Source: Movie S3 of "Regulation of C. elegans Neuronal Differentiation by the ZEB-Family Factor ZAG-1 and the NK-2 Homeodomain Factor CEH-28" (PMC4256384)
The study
The authors examine how two transcription factors, ZAG-1 and CEH-28, contribute to the differentiation of M4, a motor neuron of the pharynx (the muscular feeding pump at the front of the gut). They compare reporter gene expression and feeding movements in wild-type and mutant worms. Two types of pharyngeal muscle contraction are distinguished: pumps (simultaneous contraction of the anterior and very posterior regions) and peristalses (a wave-like contraction in the isthmus, the narrow central region).

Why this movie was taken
It is the wild-type control for the serotonin treatment, which was used to stimulate the MC and M4 neurons. One living wild-type (N2) first-stage (L1) larva was soaked for 20 min in 20 mM serotonin on a 2% agarose pad, then filmed. Single panel, greyscale transmitted light (DIC in appearance; not stated for the movies), no fluorescent marker. Recorded at 25 frames/s and played at 5 frames/s (1/5 speed); 35 frames, so about 1.4 s of real time. No clock or scale bar; scale not given.

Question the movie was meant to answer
What contractions does the pharynx make in a serotonin-treated wild-type larva, in which regions, and how often?

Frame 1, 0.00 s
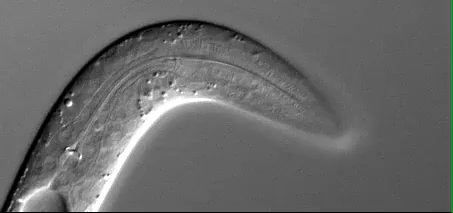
The pharynx is a muscular tube that sucks in bacteria, crushes them and passes them to the intestine. From the nose backward it comprises the corpus, the narrow isthmus and the terminal bulb, which houses the grinder. Its muscle filaments run radially, so contraction pulls the three-sided lumen open and relaxation lets it close. In a pump, the corpus, anterior isthmus and terminal bulb contract almost together; a peristalsis is a slower wave that carries trapped food along the posterior isthmus. In other work, cholinergic MC neurons set pumping rate and M4 drives isthmus peristalsis. Serotonin, a feeding signal, stimulates both, so this wild-type larva should show what an intact circuit can do.

At this instant, the corpus muscle looks relaxed: its lumen is a single thin line running back from the nose, with no open gap, and the close-up shows faint texture in the flanking muscle. Behind the bend, paired lines follow the slender isthmus toward a refractile structure that is probably the grinder. The smooth, rounded space behind it is probably a fluid-swollen intestinal lumen, perhaps reflecting swallowed fluid, though I cannot confirm this. The larva may be between pumps; one frame cannot give the rhythm or show whether the isthmus is active.

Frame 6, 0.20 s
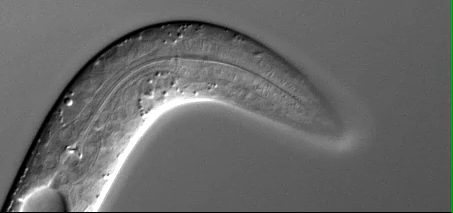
The pharynx stays at rest through these 0.2 s, with no pump and no peristalsis. The corpus lumen remains a closed line, the grinder keeps its position and shape without the tilt that terminal bulb contraction would produce, and no opening travels along the posterior isthmus. All three regions being quiet together suggests a pause between contractions rather than one silent region.

The cross-striations beside the corpus lumen, probably the radial filaments of the muscle, look slightly crisper by the end, and the lumen line a little brighter. A small focus shift could explain both, so I would not call this the start of contraction.

In other work, a pump lasts roughly 0.2 s or less, and serotonin shortens the wait between pumps without abolishing it. A pause this short is therefore compatible with stimulated MC and M4, but does not yet show that either neuron is driving the muscle.

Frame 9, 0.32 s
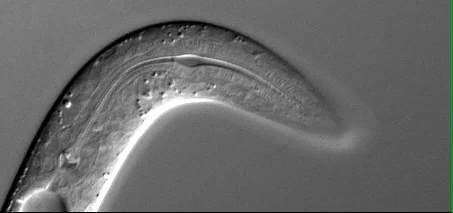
The pharynx has started a pump, ending the pause. By 0.28 s the corpus muscle begins to pull its lumen apart, and by 0.32 s the lumen gapes widest at the back of the corpus (probably the metacorpus), just ahead of the isthmus, and tapers toward the nose. This opening should draw in fluid, and bacteria if present.

The terminal bulb joins in at nearly the same time: the space behind its grinder darkens faintly at 0.24 s, the grinder clearly changes shape by 0.28 s, then tilts and shifts toward the intestine, as when bulb muscle pulls the plates apart. The body barely moves, so these are contractions of the pharynx itself. The anterior isthmus opens too, but no wave is visible farther back, so this is not a peristalsis.

In other work, MC acetylcholine triggers a muscle action potential, calcium entry drives contraction, and gap junctions couple the bulb, which MC does not contact, to the corpus [PMC6499512]. That probably happens here. The faint bulb change precedes any corpus gap, but visible movement at 40 ms sampling cannot show which region fires first.

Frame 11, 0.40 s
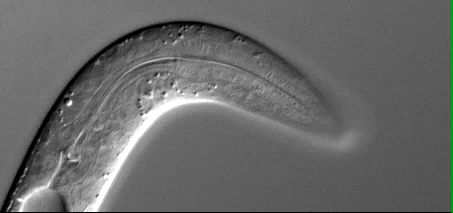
The corpus has finished the contraction phase of its pump: its muscle relaxes and the wide metacorpus gap collapses to a thin line by 0.36 s, within one frame interval. Counting from 0.28 s, the lumen was visibly open for about 0.1 s. Closure probably comes from elastic recoil of the cuticle-lined lumen as radial muscle tension falls. In other work, M3 glutamate release hastens this repolarization, but the movie cannot show that neuron.

The pharynx does not reset all at once. The anterior isthmus still shows a paired bright and dark lumen edge when the corpus is shut, and by 0.40 s this opening has shortened at its rear end, not moved backward. In other work, such a lag helps retain bacteria while fluid is expelled forward; no particles are visible here.

The terminal bulb is still contracted: its grinder plates stay spread and displaced toward the intestine at 0.36 and 0.40 s, and the line to the intestine sharpens, probably as the outlet is pulled open. At 0.40 s a short stretch of lumen just ahead of the grinder also opens. It is separate from the anterior opening and has no resolved travel, so I would not call it a peristalsis.

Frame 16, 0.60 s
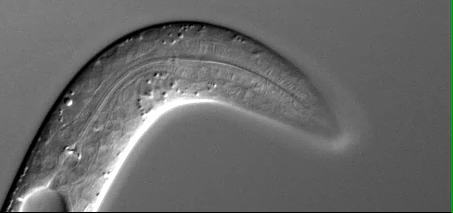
The terminal bulb relaxes between 0.40 and 0.44 s, completing the pump: its grinder springs forward from its displaced position near the intestine and regains its compact resting shape. It therefore lets go two frames after the corpus, perhaps because its muscle repolarizes later.

The anterior isthmus closes in the same step, losing its strong paired lumen edges except for a faint remnant beside the corpus, and the short opening just ahead of the grinder disappears. The outlet between bulb and intestine is slightly slower: it is still sharply outlined at 0.44 s and back to its resting appearance by 0.48 s. It probably narrows passively after muscle tension has fallen; whether anything passed through is not visible.

The pharynx then rests. No opening travels along the posterior isthmus, so no peristalsis has followed this pump so far. In other work, only some pumps are followed by one, so this silence does not indicate failed M4 function.

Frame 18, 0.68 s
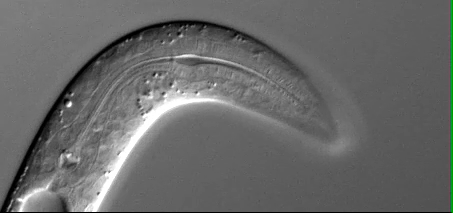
The pharynx fires a second pump, and the terminal bulb is the first region seen to move. At 0.64 s the grinder outline has changed and the space behind it has darkened, while the corpus lumen has only shifted in brightness without gaping. By 0.68 s corpus muscle has pulled the lumen open along much of its length, widest in the metacorpus just ahead of the isthmus, as in the first pump. The grinder has by then swung farther toward the intestine, and the anterior isthmus lumen is opening too. Corpus tension may already be rising at 0.64 s, so this order of visible movement does not prove that the bulb fires first.

The two corpus openings start about 0.4 s apart, a momentary rate near 2.5 per second. In other work, worms without food or serotonin usually pump more slowly and irregularly, so this probably reflects MC driving the muscle. One interval cannot establish a rate, and this movie has no untreated worm for comparison.

The posterior isthmus shows no travelling opening between the pumps, so the first one passed without a visible peristalsis. M4's contribution therefore remains untested here.

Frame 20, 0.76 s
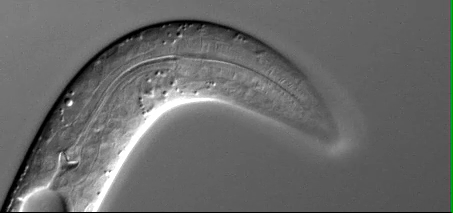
The corpus completes its second contraction while the terminal bulb is still pulling. Its muscle opens the metacorpus lumen widest at 0.72 s, then lets go so fast that only a thin line remains at 0.76 s. The lumen is open in two consecutive frames, as in the first pump, so opening again lasts about 0.1 s. That repeatability fits a brief, stereotyped muscle action potential, probably ended by repolarization that M3 may hasten.

The terminal bulb lags again. Its grinder plates spread into a clearer V at 0.72 s and stay displaced toward the intestine at 0.76 s, while the line to the intestine sharpens, probably because bulb muscle is pulling the outlet open. The anterior isthmus also keeps its paired lumen edges behind the closed corpus. Seeing this order twice suggests that staggered relaxation is built into each pump, which could hold food back as the corpus expels fluid.

No opening travels along the posterior isthmus, so there is still no visible peristalsis.

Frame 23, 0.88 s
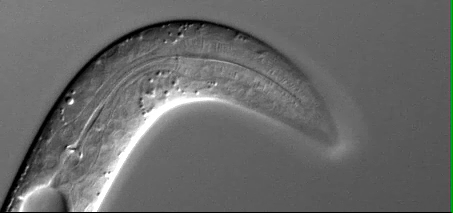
The posterior isthmus now makes what looks like the first peristalsis. By 0.80 s the anterior isthmus has nearly closed next to the corpus, and a strong opening spans the middle and posterior isthmus down to the grinder, widest near the middle. By 0.84 s the opening has a sharp front end and fills only the posterior isthmus; by 0.88 s that front end has moved farther back. The widest point moves backward too, though the stretch right beside the bulb is by then narrower than the lumen just ahead of it. This front-to-back closure fits delivery toward the bulb, although no particles are visible. In other work, peristalsis runs from the centre of the isthmus backward while its anterior part stays relaxed [PMC6499512], as seen here.

At 0.80 s the lumen beside the bulb is already open, as it was briefly late in the first pump, so the travelling wave may be joining a separate local opening.

The terminal bulb relaxes between 0.80 and 0.84 s, when its grinder springs forward, yet the isthmus stays open while the corpus remains shut. This separates the wave from the pump. In other work, M4 acetylcholine excites posterior isthmus muscle, so serotonin-stimulated M4 probably drives it; fluid squeezed back by anterior closure could contribute.

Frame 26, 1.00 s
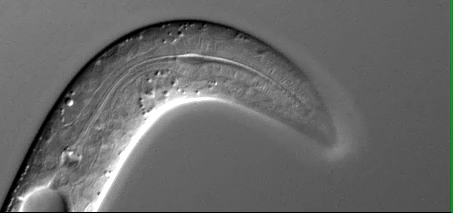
The pharynx finishes its peristalsis and then starts a third pump. At 0.92 s the front end of the opening has moved farther back, leaving a short remnant in the posterior isthmus, somewhat ahead of the terminal bulb, with only a thin lumen line from there to the grinder; by 0.96 s the remnant is gone, about 0.15 s after the wave appeared. Its steady front-to-back closure, with the corpus shut, strengthens the case for a true peristalsis, probably driven by M4. The last visible gap does not reach the bulb, so final delivery is not seen.

The terminal bulb moves next: its grinder outline changes and the space behind it darkens at 0.96 s, while the corpus lumen is still a thin line. Only at 1.00 s does corpus muscle pull the metacorpus open, with the anterior isthmus starting to part behind it. The second pump began in the same order without a preceding peristalsis, so the arriving wave is not needed to explain the early bulb. The bulb may shorten sooner, or the corpus may already be depolarized without a visible gap.

Corpus openings now begin about 0.40 and then 0.32 s apart, near 3 per second. That fits serotonin-stimulated MC, and the peristalsis has not visibly delayed the next pump.

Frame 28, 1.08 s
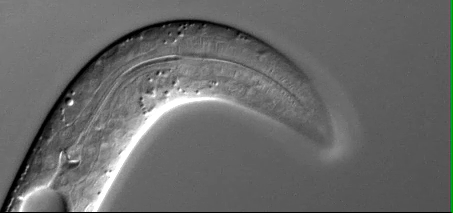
The corpus completes its third pump on the same schedule as the first two. Its muscle opens the metacorpus lumen widest at 1.04 s and has let it shut to a thin line by 1.08 s, so the lumen again gapes for about 0.1 s. The preceding peristalsis has not visibly altered this contraction.

The anterior isthmus stays open behind the closed corpus, and its paired lumen edges end abruptly at the junction. This sharp limit probably marks the border between the metacorpus muscle cells (pm4) and isthmus muscle cells (pm5), which can relax at different times although gap junctions couple them. Fluid trapped there would be ready for transport, but no particles are visible.

The terminal bulb is also still contracted: its grinder plates stay spread in a V, and the line to the intestine has sharpened, probably as the outlet is pulled open. The posterior isthmus shows no travelling opening yet, so whether M4 drives a second peristalsis remains undecided.

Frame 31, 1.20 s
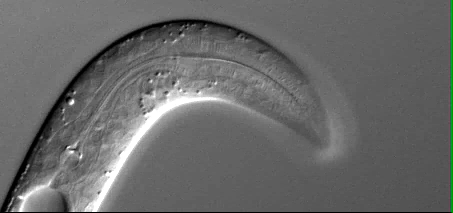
The terminal bulb completes the third pump, and the pharynx returns to rest. Its grinder is already moving forward at 1.12 s and regains its compact resting shape by 1.16 s, again one or two frames after the corpus shut. The outlet toward the intestine is sharply outlined at 1.12 s and has largely returned to rest with the grinder at 1.16 s.

The anterior isthmus closes from its rear end toward the corpus, opposite to the closure during the peristalsis. Meanwhile the posterior isthmus opens briefly just ahead of the grinder: strong paired edges appear at 1.12 s and are gone by 1.16 s. With one frame I cannot see this opening travel. A bulb-side opening has now appeared in all three pumps, each time one frame after the corpus shuts and around bulb release (0.40, 0.80 and 1.12 s), and only in the second did a travelling wave join it. That regularity suggests a normal late part of each pump, perhaps lumen pulled or fluid displaced as the bulb relaxes; a brief M4-driven contraction is also possible.

Thus only the second pump has a clearly resolved peristalsis. Serotonin evidently does not make every pump produce an equally extended wave in this larva.

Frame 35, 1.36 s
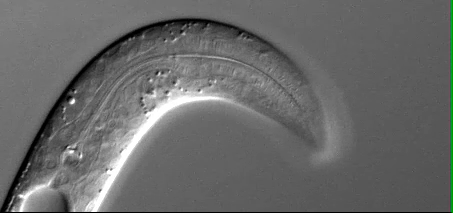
The pharynx rests after its third pump and is probably starting a fourth as the recording ends. From 1.20 to 1.32 s the corpus lumen stays a thin closed line, the grinder keeps its resting shape, and no opening travels along the posterior isthmus, so no delayed peristalsis follows the third pump.

At 1.36 s the grinder changes outline, the space behind it darkens, and the metacorpus lumen line brightens without gaping. The bulb looked this way one frame before the corpus opened in the second and third pumps, and the interval since the third pump's first bulb movement is 0.40 s, so a new contraction is the likeliest reading. The head also shifts slightly, and the corpus opening itself is not recorded, so this pump stays unconfirmed.

The intact pharynx thus makes three complete pumps in about 1.4 s, with successive onsets near 3 per second, and one clear posterior isthmus peristalsis. This is consistent with serotonin-stimulated MC and M4, but neither neuron is seen, and so short a record cannot establish how often peristalsis accompanies pumping.

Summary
The pharynx feeds by pulling its lumen open with radial muscle and letting it recoil shut. This larva's pharynx rested for about 0.2 s, then pumped three times, with corpus opening beginning at about 0.28, 0.68 and 1.00 s. Each time the corpus gaped for two frames, widest just ahead of the isthmus, while the terminal bulb pulled the grinder back. The bulb's first visible change came about one frame before the corpus gap (0.24 s, faint; 0.64 and 0.96 s). The corpus shut first (0.36, 0.76, 1.08 s); the anterior isthmus and grinder recovered one or two frames later. This lag could retain food while fluid leaves forward, though no particles are visible.

After the second pump, from 0.80 to 0.92 s, an opening occupied the posterior isthmus and closed from front to back, leaving a last remnant somewhat ahead of the bulb and gone by 0.96 s: a peristalsis, overlapping bulb relaxation while the corpus stayed shut. A fourth pump probably begins at 1.36 s. In other work, MC paces pumping and M4 drives peristalsis; serotonin probably engaged both here, but neither neuron is visible.

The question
The movie answers partly. It clearly shows which regions contract: in pumps, the corpus, anterior isthmus and terminal bulb (about 0.24–0.44, 0.64–0.84, 0.96–1.16 s); in peristalsis, the posterior isthmus (0.80–0.92 s). Frequency is weaker: three complete pumps in about 1.4 s, with onset intervals of 0.40 and 0.32 s, near 3 per second. One clear peristalsis followed three pumps; one-frame openings beside the bulb at 0.40 and 1.12 s are ambiguous. One event cannot give a peristalsis rate. Without an untreated larva here, the movie cannot show that serotonin raised either rate, nor that MC or M4 caused these contractions.

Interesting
1. The anterior isthmus stayed open behind a closed corpus, with a sharp limit at their junction (0.36–0.40, 0.76, 1.08 s). After the first and third pumps it then closed from its rear toward the corpus; before the peristalsis its front closed first. Neighbouring muscles may repolarize separately, trapping food. The lag is well supported; its cause is not. Test with muscle calcium or voltage imaging, fluorescent beads, and M3 ablation.

2. The isthmus lumen beside the grinder opened in all three pumps, one frame after the corpus shut (0.40, 0.80, 1.12 s); only at 0.80 s did a travelling wave join it. It may be a regular late part of the pump, tied to bulb relaxation or displaced fluid, or a brief M4-driven contraction. The timing is repeatable, but confidence in the cause is low. Film faster with M4 calcium imaging, and ask whether the openings survive M4 ablation.

3. The grinder changed about one frame before the corpus visibly opened, clearly at 0.64 and 0.96 s. No peristalsis preceded the 0.64 s event, so an arriving wave is not required. The bulb may shorten earlier, or grinder movement may simply reveal tension sooner than a lumen gap does. Confidence in true bulb-first firing is low. Compare muscle calcium or voltage onset in bulb and corpus in many high-speed recordings.

